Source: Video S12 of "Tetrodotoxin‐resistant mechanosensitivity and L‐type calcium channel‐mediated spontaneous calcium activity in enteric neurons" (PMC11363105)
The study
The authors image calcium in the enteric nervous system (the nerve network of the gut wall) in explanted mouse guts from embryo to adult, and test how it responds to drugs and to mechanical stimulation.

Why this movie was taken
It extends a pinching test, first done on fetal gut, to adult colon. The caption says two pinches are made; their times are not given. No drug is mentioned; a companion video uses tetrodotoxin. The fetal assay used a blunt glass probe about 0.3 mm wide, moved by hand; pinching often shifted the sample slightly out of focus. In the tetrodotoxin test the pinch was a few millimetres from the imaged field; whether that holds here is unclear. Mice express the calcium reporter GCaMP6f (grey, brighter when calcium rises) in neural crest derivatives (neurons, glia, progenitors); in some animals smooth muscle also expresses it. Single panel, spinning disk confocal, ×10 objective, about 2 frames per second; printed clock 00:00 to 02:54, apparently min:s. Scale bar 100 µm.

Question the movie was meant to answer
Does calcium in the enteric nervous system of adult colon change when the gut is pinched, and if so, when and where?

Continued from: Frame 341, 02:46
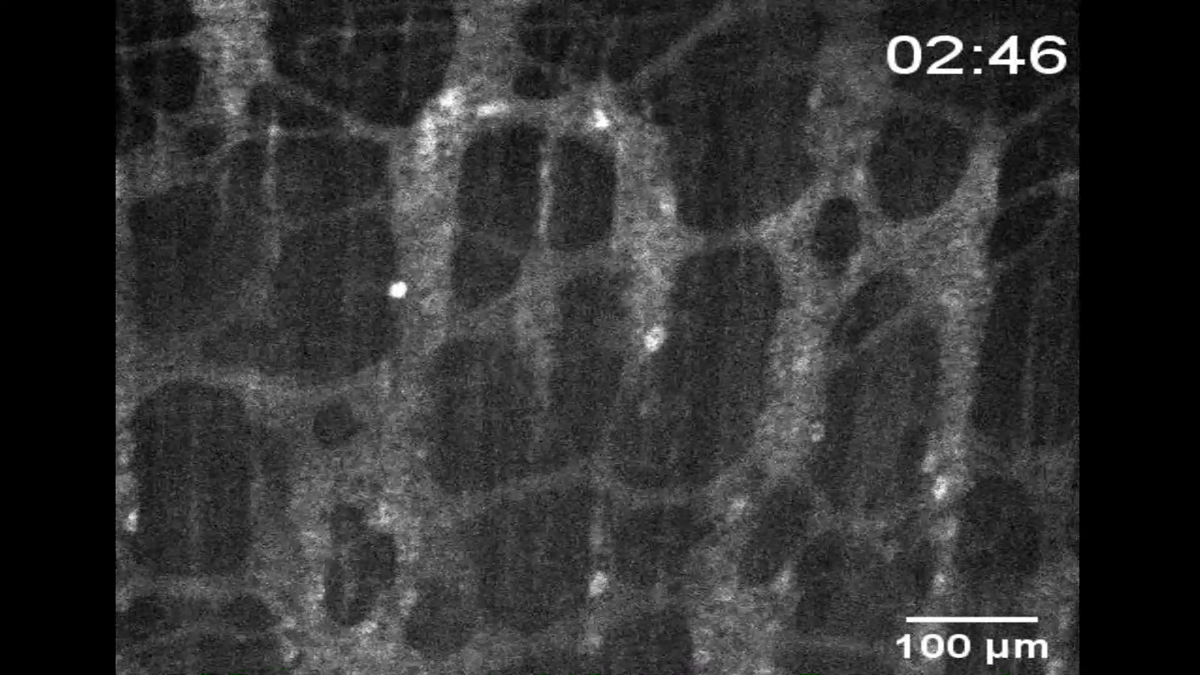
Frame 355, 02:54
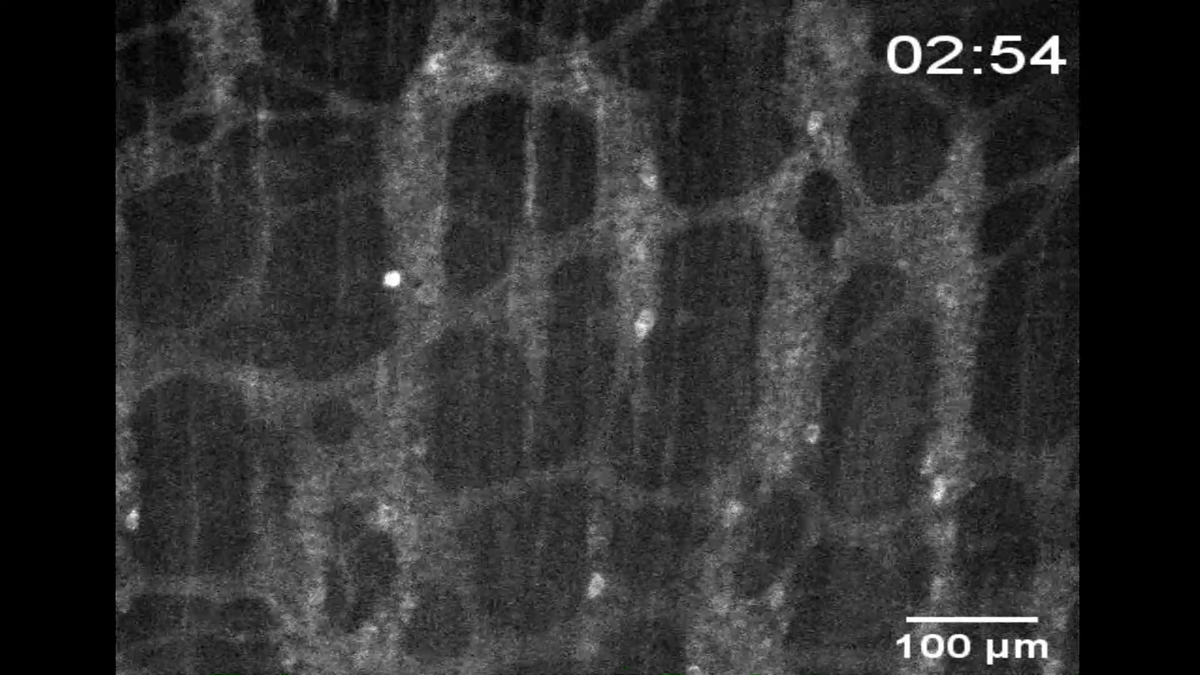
The muscle probably relaxes gradually while single enteric cells keep firing. The bridge above the paired meshes returns about 25 µm, most of it by 02:49, while the ganglion cells lowest in the field barely move. The stretch between them lengthens by nearly a tenth, and the paired meshes elongate.

Below the small mesh hole, the cell that flashed at 02:44 fires again at 02:49 and once more at 02:52, each time dimming within about a second, against steady neighbours. Counting its weaker event at 02:38, it has fired every 3–6 s in a still, a contracting and a relaxing wall. Repeats this brief fit intermittent neuronal bursts, and their timing gives no sign that the cell drives contraction.

Part of the bridge brightens at 02:51–02:53 and dims by 02:54 as the wall lengthens, so closer packing no longer explains all its signal; neurons, fibres or glia could contribute. The cell on the tract beyond the broad ganglion stays lit. No volley or wave appears. More than a minute after the second presumed pinch, the plexus has not returned to the near-silent baseline, though whether pinching caused this lasting activity remains unproven.

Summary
The enteric nervous system of the colon wall groups neurons and glia into ganglia joined by fibre tracts. In other work, deformed mouse colon neurons fire within a second, even with synapses blocked (PMC3388088), and synapses pass activity to motor neurons. Here the plexus was nearly silent until 00:25, while the wall swung gently about every 5 s. At 00:26, probably the first pinch, signal more than doubled in ganglia and meshes alike and the wall lurched, settling far from its start. A few dozen cells then lit asynchronously, most between 00:30 and 00:50, and fewer flashed until 01:39. At 01:40, probably the second pinch, the field flashed again. This gave way within 2–5 s to asynchronous bursts, with a dense cluster bright until about 02:00 and flickering to 02:25. Single cells flashed to 02:52, while the wall repeatedly contracted locally. Brief bursts fit neurons best; longer signals could be glial. No wave crossed the plexus.

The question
The movie answers partly: calcium very probably rises after pinching. The flashes at 00:26 and 01:40 are weak evidence alone, because meshes brightened by the same factor and the tissue could not be matched. Better evidence comes from settled tissue: after 00:28 many cells switched on in ganglia that showed no such events before the pinch, and some of them fired again later. Matched ganglia also stayed roughly 20% brighter after the first pinch and declined over about a minute, but meshes did too, so focus or illumination could contribute. The response is patchy, strongest after the second pinch in the cluster above the small mesh hole, which has no baseline. Pinch times are inferred. A companion adult colon, not visibly pinched, shows scattered spontaneous flashes, so later activity need not be evoked. In the tetrodotoxin companion, ganglia still brighten within about a second of the presumed pinch and fade over more than 20 s, so that response does not depend wholly on sodium spikes.

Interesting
First, one ganglion kept many cells lit for seconds while its neighbours had only a few. It could lie nearer the probe or hold more mechanosensitive neurons. I am fairly sure of the difference, unsure of its cause. Pinching at mapped distances, with a calcium-independent reference fluorophore, would separate these.

Second, certain cells responded again and again: one beside the broad ganglion's hole lit after both pinches and also at 01:24 and 01:39. They could be excitable, pinch-sensitive neurons or spontaneously active cells. The repeats are convincing; the link to pinching is moderate. Unpinched recordings of the same field, tetrodotoxin, purinergic blockers and neuron- or glia-specific reporters would test it.

Third, the wall moved rhythmically before any pinch, about every 5 s, and again at 01:21–01:39, about every 6–7 s and more strongly at first, without matching ganglionic flashes. Muscle paced by interstitial cells of Cajal, which fire at about 15 cycles per minute at the submucosal border of mouse colon (PMC7806270), could drive it. I am fairly confident of the rhythm, less of its pacemaker. Imaging muscle or interstitial-cell calcium with and without tetrodotoxin would show whether the rhythm needs nerves.

